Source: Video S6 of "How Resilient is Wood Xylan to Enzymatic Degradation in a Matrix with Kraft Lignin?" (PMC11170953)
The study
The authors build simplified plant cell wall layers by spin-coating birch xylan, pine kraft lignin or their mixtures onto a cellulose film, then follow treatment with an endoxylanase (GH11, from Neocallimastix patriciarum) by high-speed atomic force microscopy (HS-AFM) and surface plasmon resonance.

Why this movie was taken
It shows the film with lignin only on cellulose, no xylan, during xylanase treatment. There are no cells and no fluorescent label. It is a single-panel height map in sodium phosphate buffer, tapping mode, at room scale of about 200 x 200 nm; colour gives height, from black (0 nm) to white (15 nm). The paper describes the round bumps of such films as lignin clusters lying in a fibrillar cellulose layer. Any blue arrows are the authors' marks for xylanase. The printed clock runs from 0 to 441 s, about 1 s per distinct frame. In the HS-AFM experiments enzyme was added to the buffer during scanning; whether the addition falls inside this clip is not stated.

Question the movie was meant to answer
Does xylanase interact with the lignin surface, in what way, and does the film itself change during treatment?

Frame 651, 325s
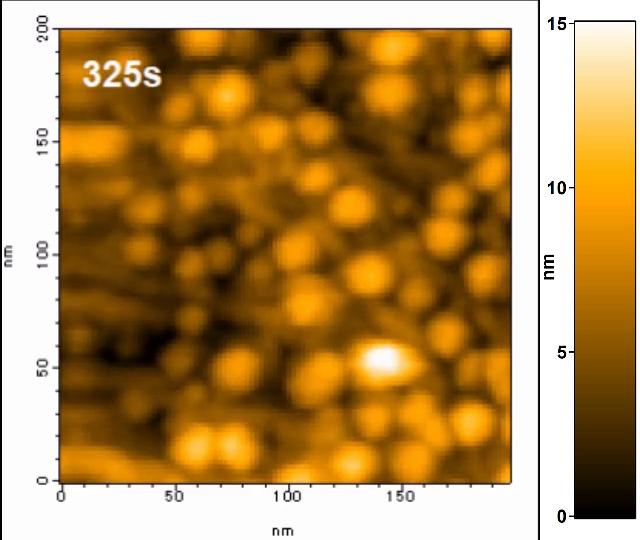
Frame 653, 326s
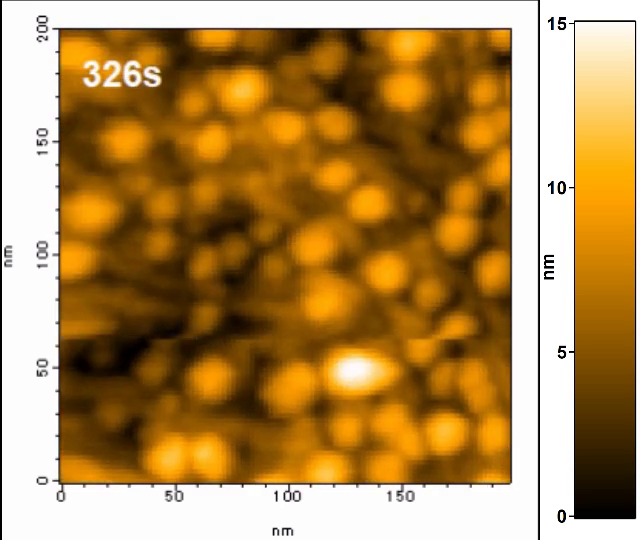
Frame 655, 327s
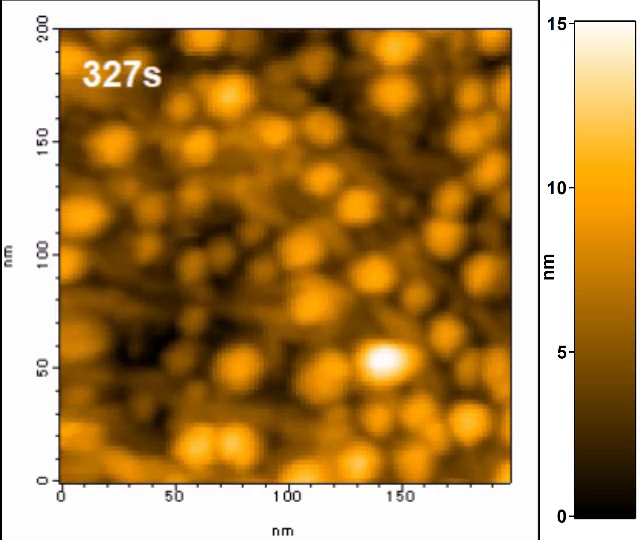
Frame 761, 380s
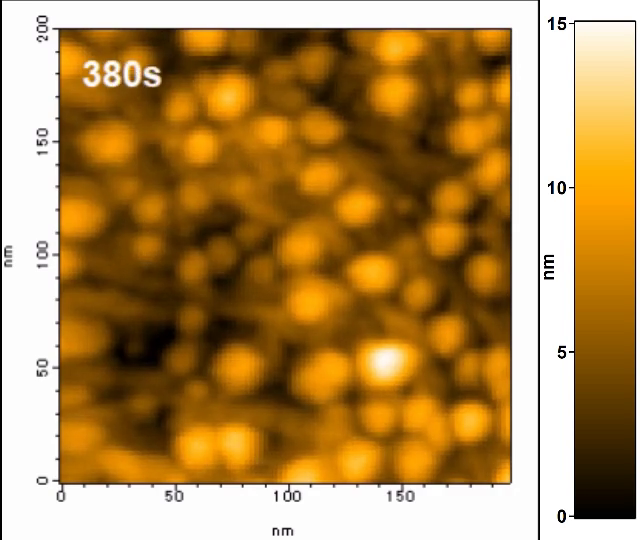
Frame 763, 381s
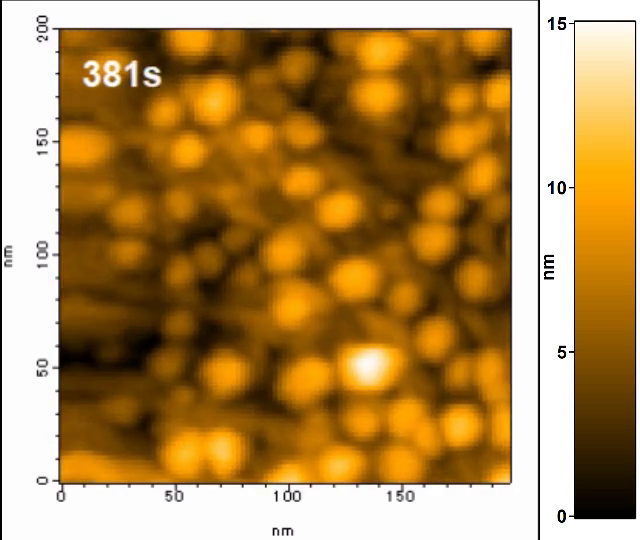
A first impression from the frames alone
A broad mass joins or rearranges on one lignin cluster in a single scan and stays for about 116 s. Seen: the crown is near 13 nm through 324 s and reaches the 15 nm ceiling at 325 s. The raised area is about 40 by 20 nm, and the gain persists to 441 s through several scan jumps while other large clusters keep their heights. Inference: the volume is several times that of a marked visitor, so one GH11 molecule cannot explain it. Candidates are a landed lignin fragment, a turned or swollen lignin globule, or an enzyme aggregate captured from solution. The authors do not mark it. It is the largest lasting change in a film expected to be inert, and a lignin surface that gains material could mask losses in a bulk signal such as SPR.

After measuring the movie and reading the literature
One lignin bump suddenly gains a lasting lump
In one movie of an enzyme-treated lignin film, one bump about 19 nm wide grew by at least 2 nm in height and roughly doubled its upper volume within a single one-second scan and stayed enlarged for the remaining 116 s; what the added material is, and whether the enzyme or the scanning tip caused it, is untested.

What cannot be tested comes first: there is no enzyme-free lignin movie, no second lignin-only movie, and no phase, error or retrace channel. The event is therefore a single case (1 of 21 measured clusters, 1 movie) whose cause and composition are inferred.

The observation itself holds. Between the scans at 324 and 325 s the tallest lignin cluster rose from about 12.7 nm to the 15 nm display ceiling, while the other 20 clusters changed by -0.52 to +0.21 nm. Its upper volume went from 517 to 1417 nm3, then fell to 1031 and ended at 1093, about double. No gain above 212 nm3 appeared in 4 quiet comparisons, against 1190 for the event. It survived scan jumps at 326, 381 and 408 s. The footprint is 29 by 19 nm at first, 25 by 19 later, not 40 by 20. Some evidence tempers it: a fifth of the early volume went within a minute, the swelling at 382-407 s is shared by other clusters, and the double cluster at the bottom edge shows smaller unmarked changes.

One xylanase molecule cannot explain it. The marked visitors I could resolve add 26-148 nm3 (7 measurements, 5 sites); the event added about 1185 at onset and at least 818. The same group saw only dimers and brief trimers of this enzyme on mica. I favour capture of loose lignin or debris (about 45%), then movement of the same globule under the tip (about 27%) and an enzyme aggregate (about 15%). The first two cannot be separated with these data.

The paper calls the film unchanged and finds no clear nonreversible binding. Figure 3o, captioned as after treatment, appears by eye to be the same field: 7 compared neighbours have counterparts. The cluster there is still one of the two tallest with an off-centre crown, but its excess height, about 2 nm by eye, is below the movie's, so part of the gain may have gone. A neighbour carries a lobe absent from the movie; that is tentative near a distorted margin.

The SPR suggestion is not supported by one event. The five other movies cannot test repetition. Tip disturbance and enzyme aggregates on lignin are known kinds; what is left as new is one timed, lump-sized, lasting gain of unknown nature. Interest is low to modest.

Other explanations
1. Turning, spreading or partial lifting of the same globule under the tip, about 27%. For: slight loss at its lower edge as the top gained; buried volume is invisible, so doubling of upper volume does not rule it out. Against: no comparable surrounding loss. No available test separates this from capture.
2. Xylanase aggregate, about 15%. For: enzyme is present by the authors' arrows, and SPR shows net gain on lignin not fully washed off. Against: at onset the volume is 8-46 times, and at its minimum (818 nm3) 6-31 times, the marked visitors resolved (26-148 nm3; 7 measurements at 5 sites, an eighth unresolved at 2 nm3, other arrows not measured). A 25.8 kDa protein occupies about 31 nm3 (calculated), and only dimers and brief trimers of this enzyme were seen on mica.
3. Instrument artefact, about 8%. Against: 20 of 20 other measured clusters do not share the step, field median 5.23 then 5.13 nm, persistence through jumps at 326, 381 and 408 s. For: part of the early width and the 382-407 s swelling look like imaging effects.
4. Swelling, about 5%: lignin powder takes up only 2.7% moisture, and 0 of 20 other clusters swelled.

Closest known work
Nearest opened: PMC11170953 (source): same movie; reports transient single visitors and an unchanged film, not this step.
PMC11898079 (passages opened): same group and enzyme by HS-AFM on mica; height 3.2 nm, dimers and brief trimers, xylan segments moved probably by the tip. Differs: no lignin, no large lasting gain reported in those passages.
PMC9107766 (passages opened): GH11 xylanases and spruce lignin; cites cellulase TrCel7B forming aggregates on lignin. Differs: other enzyme for the aggregates, and the xylanase tests are bulk assays.
PMC7496922 (abstract in search only): HS-AFM scanning can disrupt weak binding; DNA origami system.
Left as new: only the time-resolved sight of one lump-sized, 116 s gain on one lignin cluster, cause unknown.

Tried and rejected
Tip or display change: 20 of 20 other measured clusters do not share it.
Arrow overlay: none near the target; arrows did contaminate the step detector and one null (+168 nm3).
Donor cluster: none convincing; largest losses lie in warped areas.
Gradual precursor: peaks 12.35-12.96 nm at 316-324 s, no clear ramp.
Second growth at 395 s: only 11 nm3.
Repeats in the late frames of movies S3-S5: uninformative.
SPR masking: one event in one 200 nm field cannot support it.
Could not be run: retrace, phase, enzyme-free buffer, label; computed registration of Figure 3o (figure files not in the sandbox).

